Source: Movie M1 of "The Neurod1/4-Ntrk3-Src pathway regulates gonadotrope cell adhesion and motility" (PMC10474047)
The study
The authors use αT3-1 cells, an immortalized mouse line that models immature pituitary gonadotrope cells, to ask what the transcription factors NEUROD1 and NEUROD4 do in them. They compare unmodified (WT) cells with CRISPR/Cas9 double mutants (ΔΔ) lacking normal expression of both genes.

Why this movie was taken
It belongs to the live-cell tracking assay, cited together with Movie M2 for WT and ΔΔ cells. The caption gives only "Movie M1"; from the order in the text this is most likely the WT movie, but no label confirms it. Cells were seeded sparsely on Matrigel-coated plastic and filmed at 37 °C and 5% CO2; the assay lasted 16 h. In the assay, nuclei were labelled with H2B-mCherry for tracking, but the frames seen here are a single greyscale transmitted-light (phase-contrast-like) view with no visible colour channel. There are 132 frames of 1024 by 1024 pixels. No clock or scale bar is visible, and the frame interval is not stated.

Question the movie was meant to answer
How do the individual cells behave on the coated surface over the recording, and do their positions change?

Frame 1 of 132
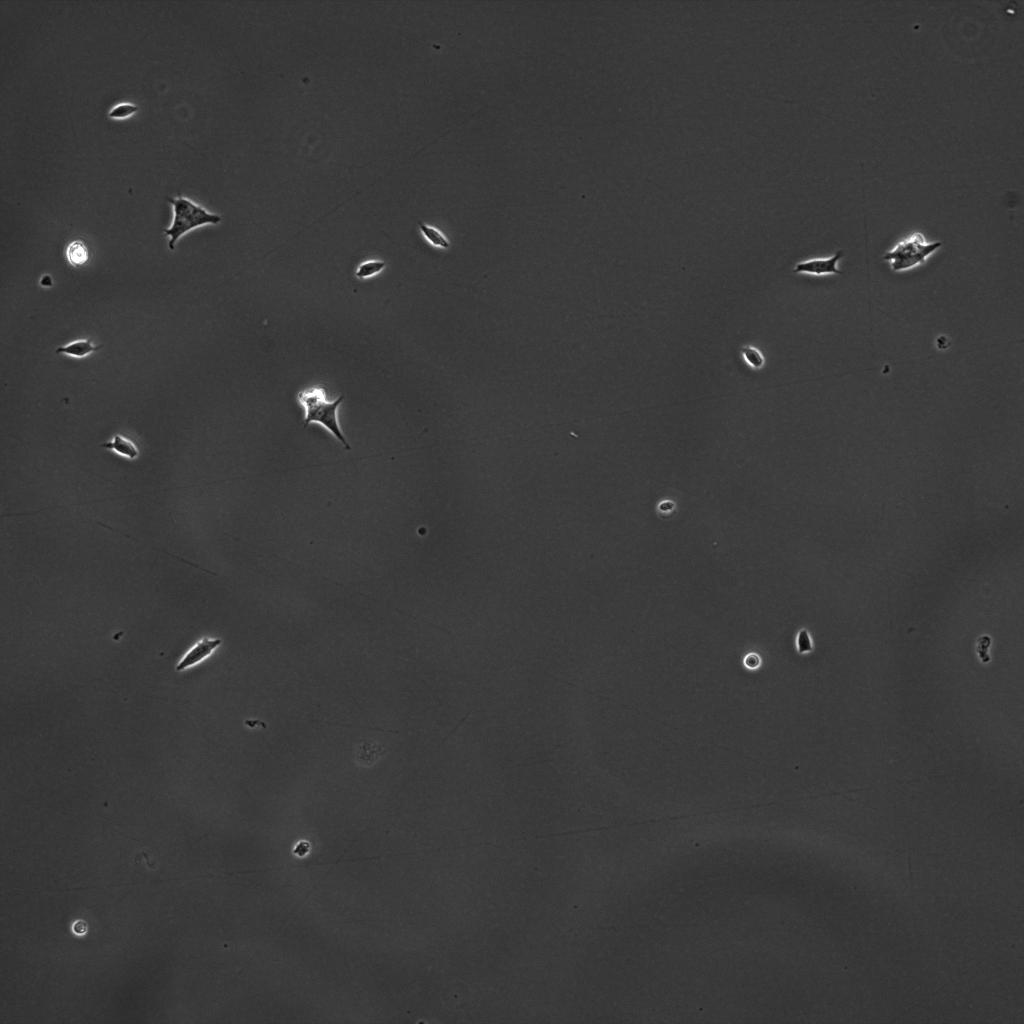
These gonadotrope-lineage cells have attached to Matrigel, a laminin- and collagen IV-rich matrix that cells generally grip through integrins. Adhesions link that matrix to actin and myosin; in crawling cells, actin polymerisation pushes out a front while myosin contraction pulls in the rear, so a cell's shape reflects the balance of protrusion, adhesion and tension. In the embryo, immature gonadotropes must take up positions within the developing pituitary, and the study asks whether NEUROD1 and NEUROD4, transcription factors tied to migration in neural lineages, influence such behaviour. Sparse seeding leaves most cells without neighbours, so any displacement should largely reflect each cell's own motility.

At the start the population is already mixed. Many cells are spindle-shaped with tapered ends, which suggests they are anchored and under tension along one axis. One large cell is spread into a triangle with several pointed corners, probably competing adhesion sites with no single dominant front. A few cells are round and strongly refractile, so they are thick and weakly spread: newly settled, preparing to divide, or dying, which one frame cannot separate. One spread cell carries a bright, rounded mass at its side, perhaps a second cell. Small dark bodies are probably debris. Polarity is visible, but movement is not yet.

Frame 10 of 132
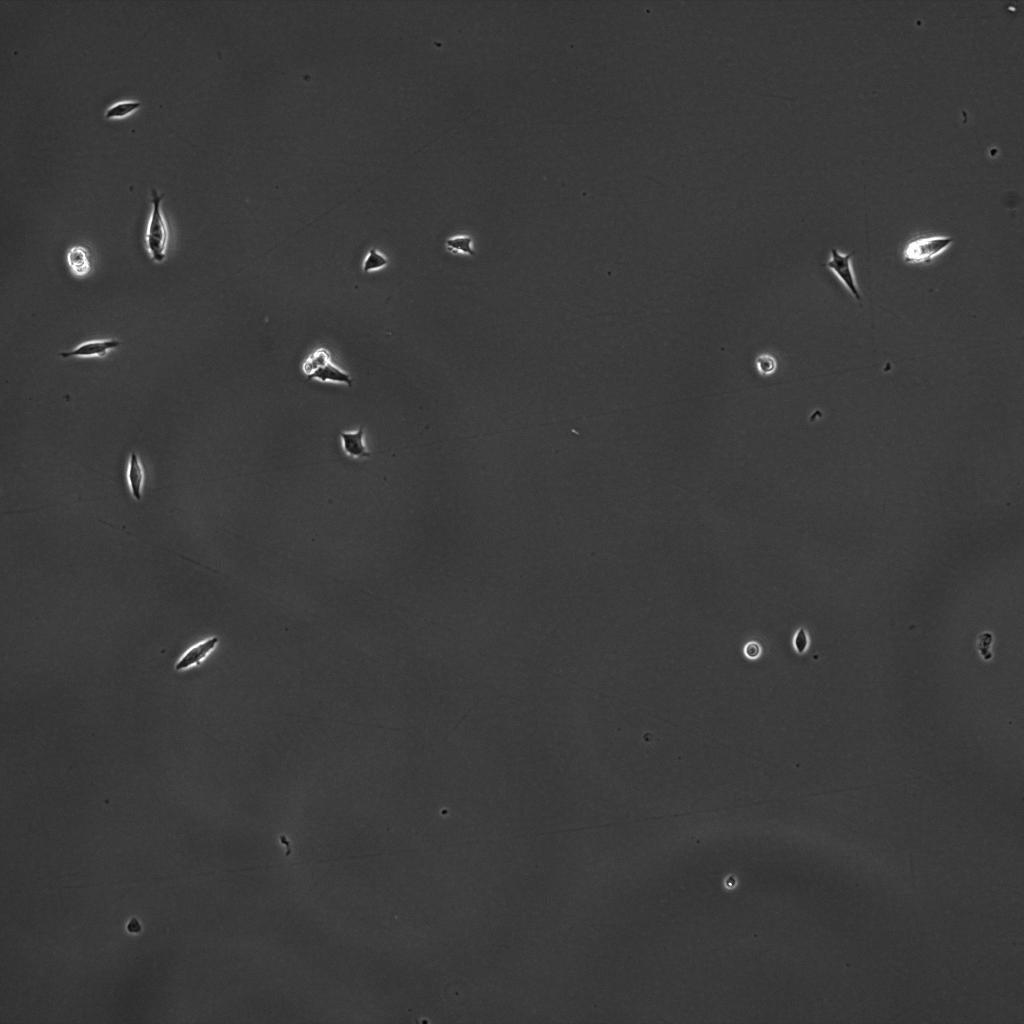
The cells are now clearly motile, but mostly by remodelling and turning in place: adhesions seem to form and release at several edges, so polarity keeps being reassigned. The triangular cell loses its competing corners, narrows into a spindle and shifts about half a cell length. Several smaller cells swing their long axes or shorten and re-spread, while two spindles barely move, so motility varies among neighbours on the same matrix.

The spread cell with the bright mass was indeed more than one cell. It stretches, its waist thins to a fine thread, and the thread is then gone, leaving a small spread cell apart from the bright cluster. Opposing traction probably pulled them apart; the thread could be a retraction tether or a late bridge between daughters, since no division was seen.

The brightest round "cell" looks like an attached pair, alternating between one and two lobes as if rotating. Some smaller round bodies vanish abruptly, so they were probably floating, not settled.

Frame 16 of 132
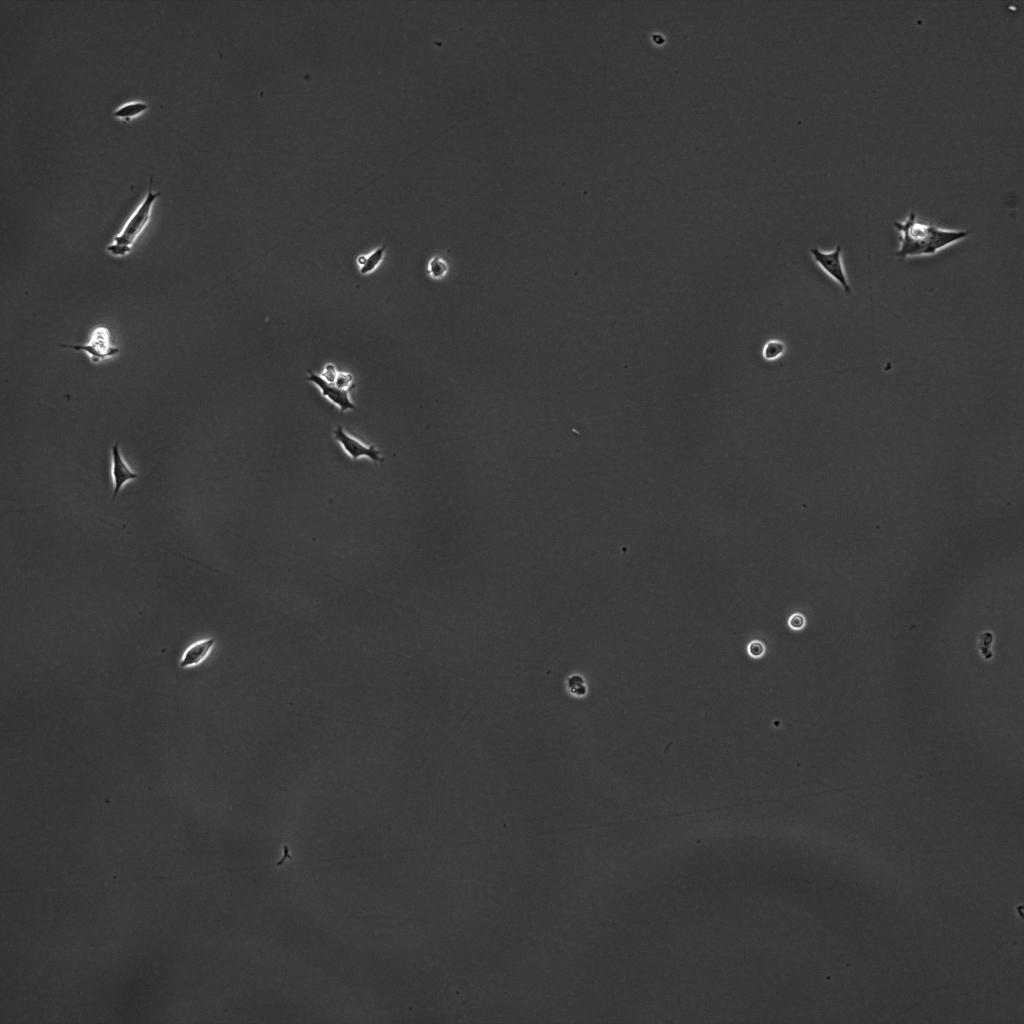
Contact between cells now shapes the population. The round pair travels several times farther than its spread neighbours in the first two frames, reaches the horizontal spindle and stays on it. The spindle holds its place, so the pair, probably weakly anchored, did the moving by rolling or drifting. Cell-cell adhesion, perhaps cadherin-based, could then hold it. In the central cluster, refractile cells likewise stay attached while the spread cell beneath reshapes and turns.

Elsewhere, the large spindle swings about its narrow, anchored end as the other end widens into a ragged protrusive front, but its body gains little ground. The bright-ended cell spreads into several corners late in the interval, whereas the four-cornered cell narrows into a spindle.

One small spindle rounds abruptly by frame 12 and stays spherical. That fits mitotic rounding or loss of adhesion; no division is visible. A second small cell rounds only in the latest frame, so its fate is open.

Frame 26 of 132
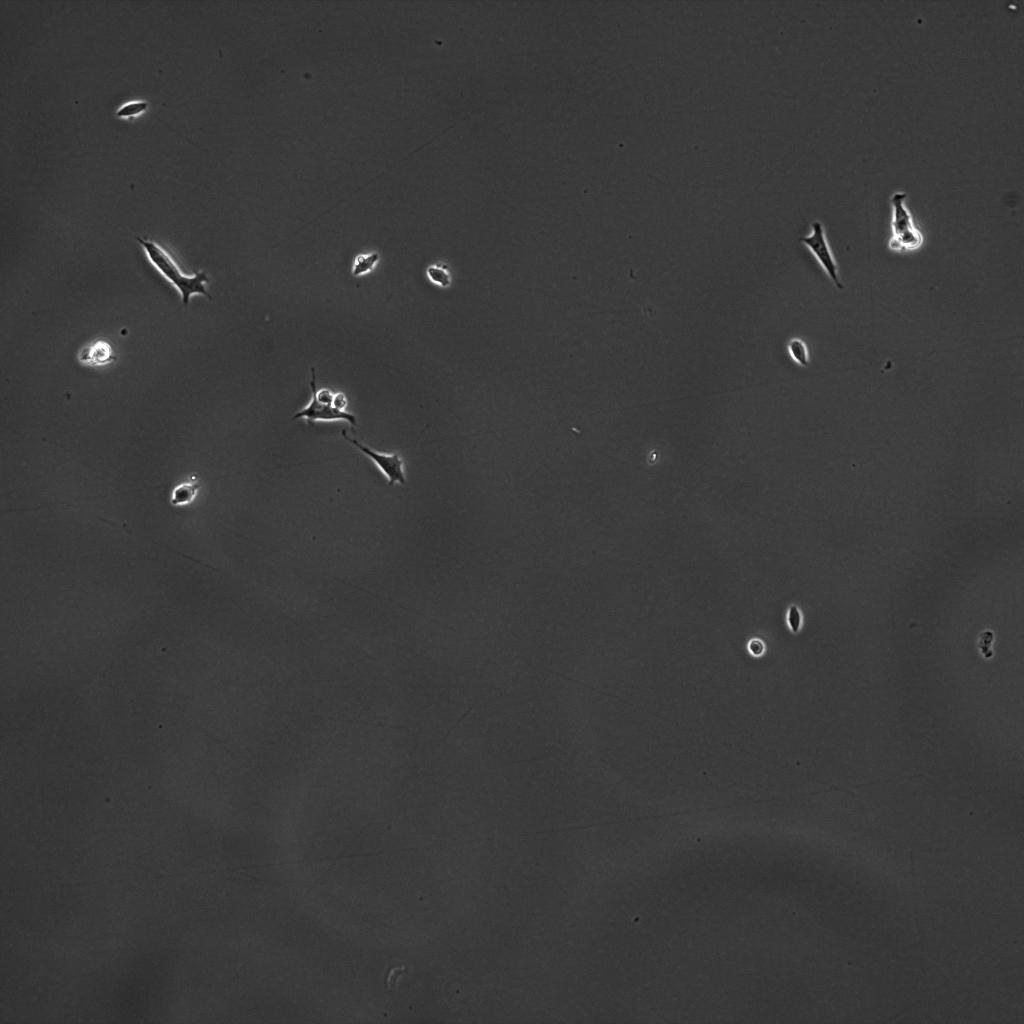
The cells are now changing position as well as turning, and one has probably divided. The lower-left spindle rounds into a sphere by frame 18, then appears as two touching spheres by frame 21. This fits mitotic rounding, where cells dismantle most adhesions and stiffen their cortex, followed by cytokinesis. The doublet, or part of it, then drifts rapidly out of view, probably carried by fluid while weakly anchored, so this displacement is not migration. By contrast, round cells that re-elongate without dividing show that rounding can simply be reversible loss of spread.

The large spindle finally releases its narrow end, which trails behind the broad protrusive front: adhesion turnover now turns pivoting into travel. The triangular cell becomes a spindle, moves roughly a body length, then shortens.

Beside the central cluster, a neighbour makes contact, then breaks away by frame 21, its broad front facing outward and a thin tail behind. Contact inhibition of locomotion could explain this, but so could chance repolarisation.

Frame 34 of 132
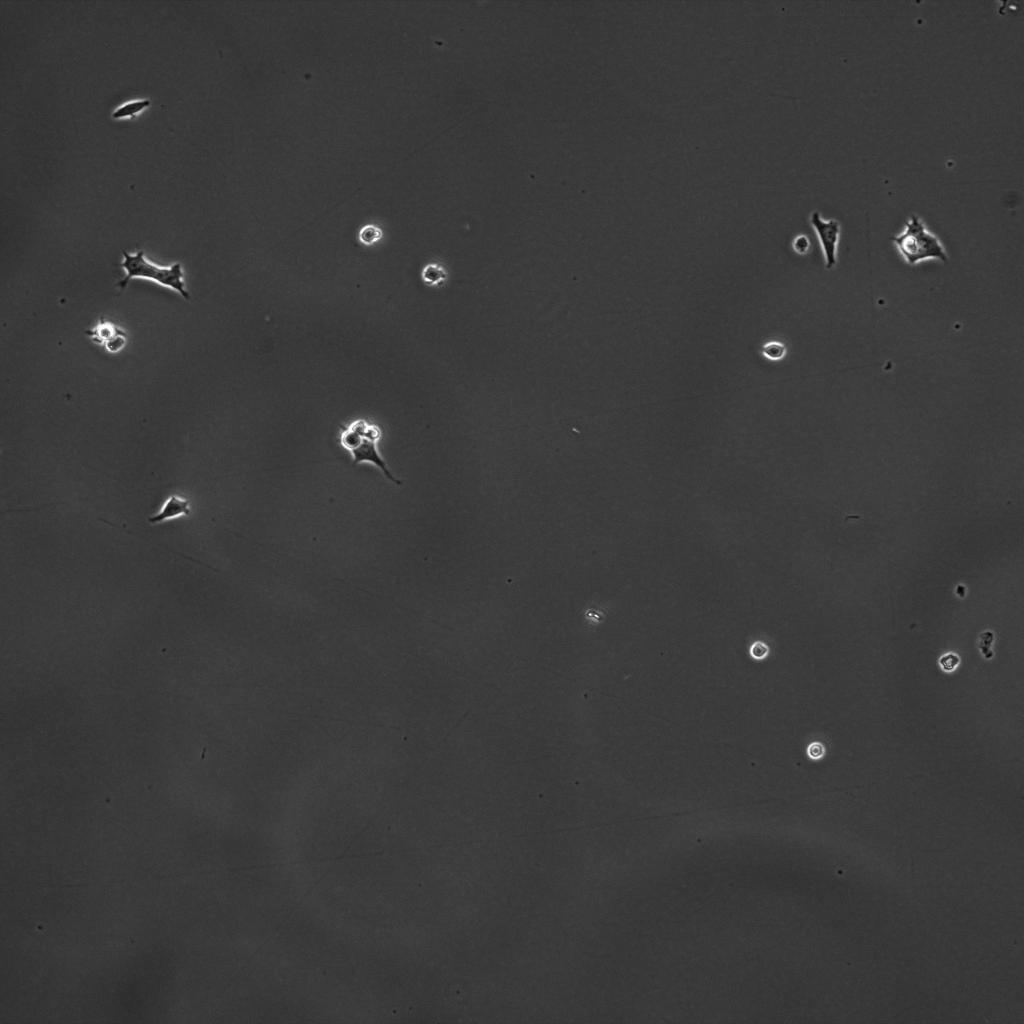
Contact and detachment now do more to reposition cells than steady crawling. The base cell of the central cluster stretches toward the neighbour that broke away and meets its tail by frame 27. Its own rear thins into a long tether that fragments by frame 31, and the cell rounds up against that neighbour. The refractile group ends up riding on the neighbour, which keeps one process facing outward. Retained adhesion and contractile recoil probably outweigh repulsion, weakening my earlier contact-inhibition idea.

The large spindle converts its trailing end into a second protrusive front. With ragged fronts at both ends, probably pulling against each other, it gains little ground, so its travel was not sustained.

The small cell below the spindle rounds at frame 33 and is spread again by frame 34 without dividing. A lower-right spindle also rounds but apparently loses its grip: a sphere lies several diameters away one frame later, in the direction other round cells drift. That displacement is probably fluid transport, not migration.

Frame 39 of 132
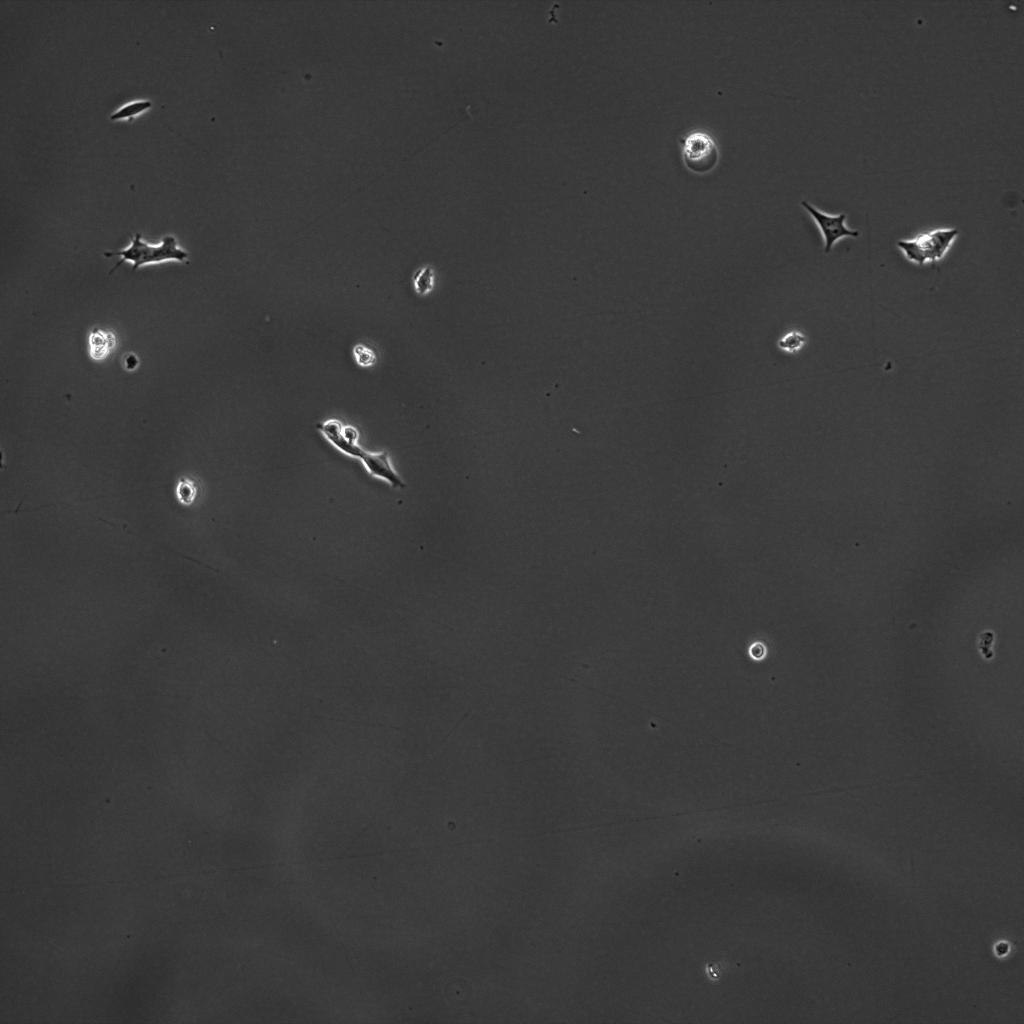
Renewed spreading now rearranges the central cluster. A rounded member, probably the base cell that recoiled earlier, lengthens from frame 36, and by frame 39 two elongated cells lie end to end, joined at a narrow waist. Cell-cell adhesion probably holds while each grips the matrix and pulls outward, so recoil was a temporary state. At least one refractile cell still rides on the chain.

The large spindle keeps rebuilding both fronts and gains only a fraction of its length. The triangular cell on the right gains pointed corners and shifts slightly. The small cell below the spindle rounds again by frame 37, still undivided. The refractile group nearer the spindle loses its spikes and shows up to three lobes; division or regrouping could explain this.

Three round bodies slide down the same path at similar speeds, strengthening the drift interpretation, yet another stays put, so a round cell can remain anchored. One of the two small spindles above the cluster shows how a cell enters the drift: it briefly re-spreads at frame 36, rounds at frame 37, and by frame 39 lies more than four of its diameters lower. It has probably lost its matrix grip, so this jump is passive.

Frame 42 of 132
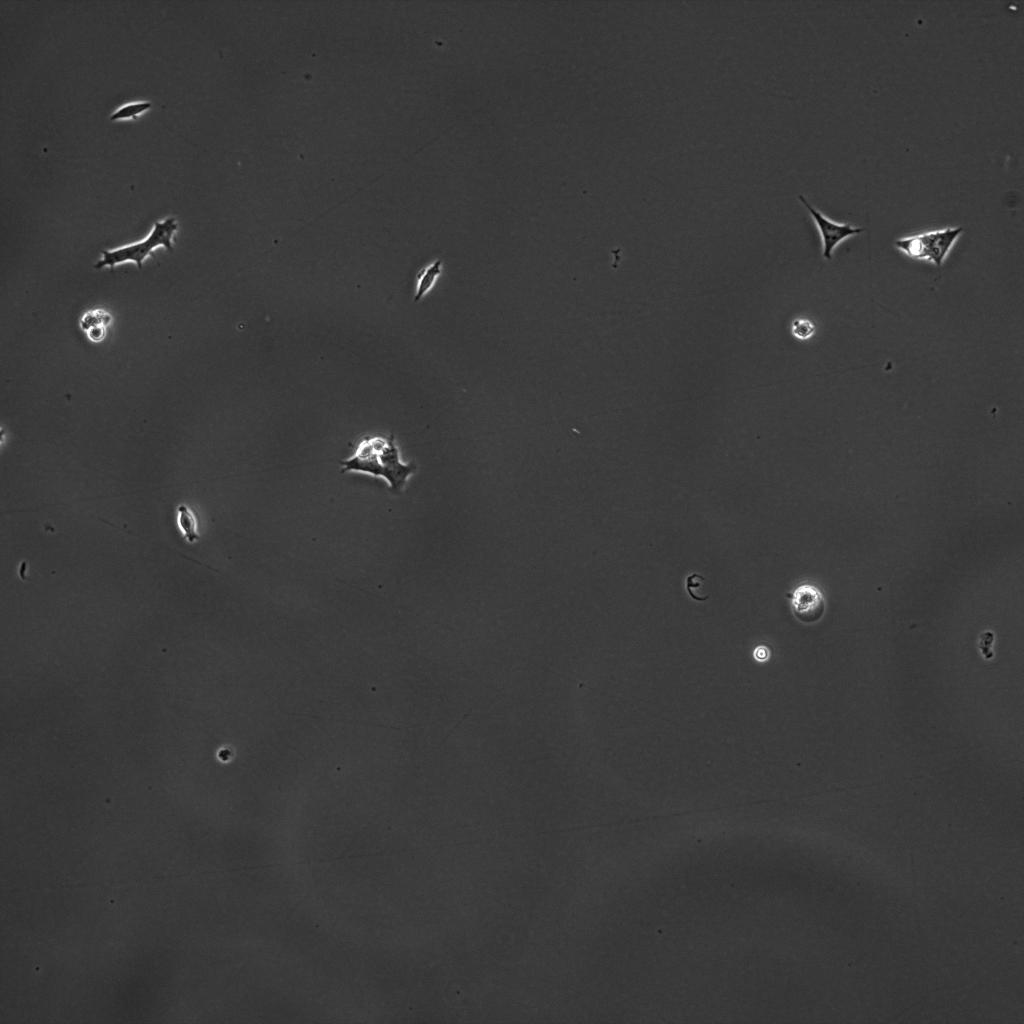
The central chain has collapsed into a compact aggregate. Between frames 39 and 40 its two end-to-end cells shorten toward each other, probably because contractility outweighs outer grip while cell-cell adhesion holds. The former small spindle that lost its grip above, now a round cell with a small bright body on its side, reaches the aggregate in the same step and by frame 41 is incorporated into it. It came down the drift direction at nearly four diameters per frame, so capture of a detached cell is far likelier than crawling. The aggregate then sends spiky protrusions out all round, with no single front.

The large spindle swings obliquely, then lengthens with both fronts active, so it reorients more than it advances. The lobed refractile group below it stays nearly in place. Two compact, oval cells, one above and one below the aggregate, re-elongate, the lower one also shifting; a small cell on the right instead rounds up. Rounding thus remains largely reversible.

A large, granular round cell with a smooth pale bulge, probably dying, descends steadily beside a curved fragment, and a dark body descends on the left: passive transport. A small round cell stays almost fixed.

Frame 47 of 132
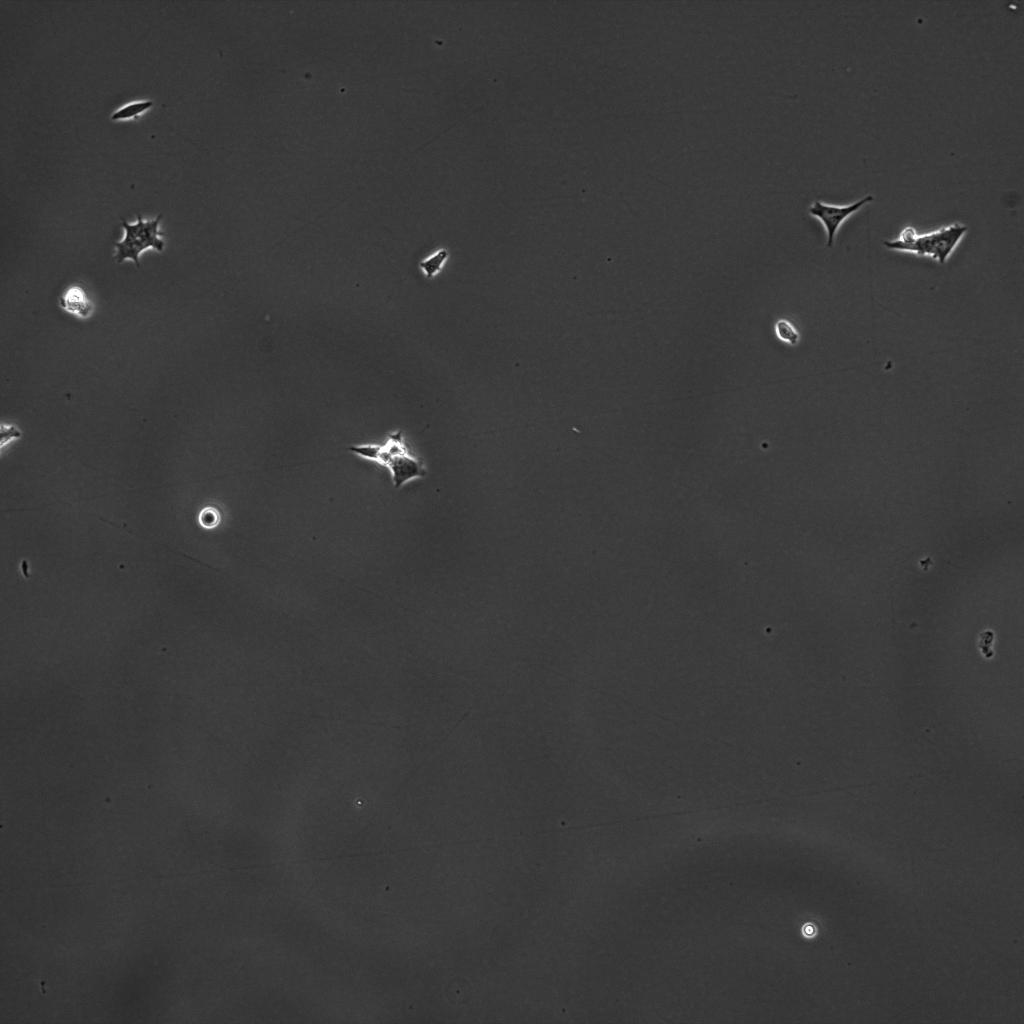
The cells keep rewriting their polarity rather than travelling. The large spindle retracts from both ends and by frame 47 is a compact star with spikes all round, its centre almost unmoved: contraction has ended the tug between two fronts, leaving none dominant. The three-cornered cell on the right withdraws one long process and grows another on a different side. The aggregate does the reverse, focusing its spikes into a narrow arm opposite a broad front, so its members probably pull outward again.

The oval cell below the aggregate becomes a smooth sphere by frame 46. Mitotic rounding is possible, but no division is visible. The lobed refractile group compacts and shifts by roughly two thirds of its own width against the drift, so an attached member is probably crawling.

The round cell I called almost fixed starts descending after frame 43, following the large granular one; its anchorage was only temporary.

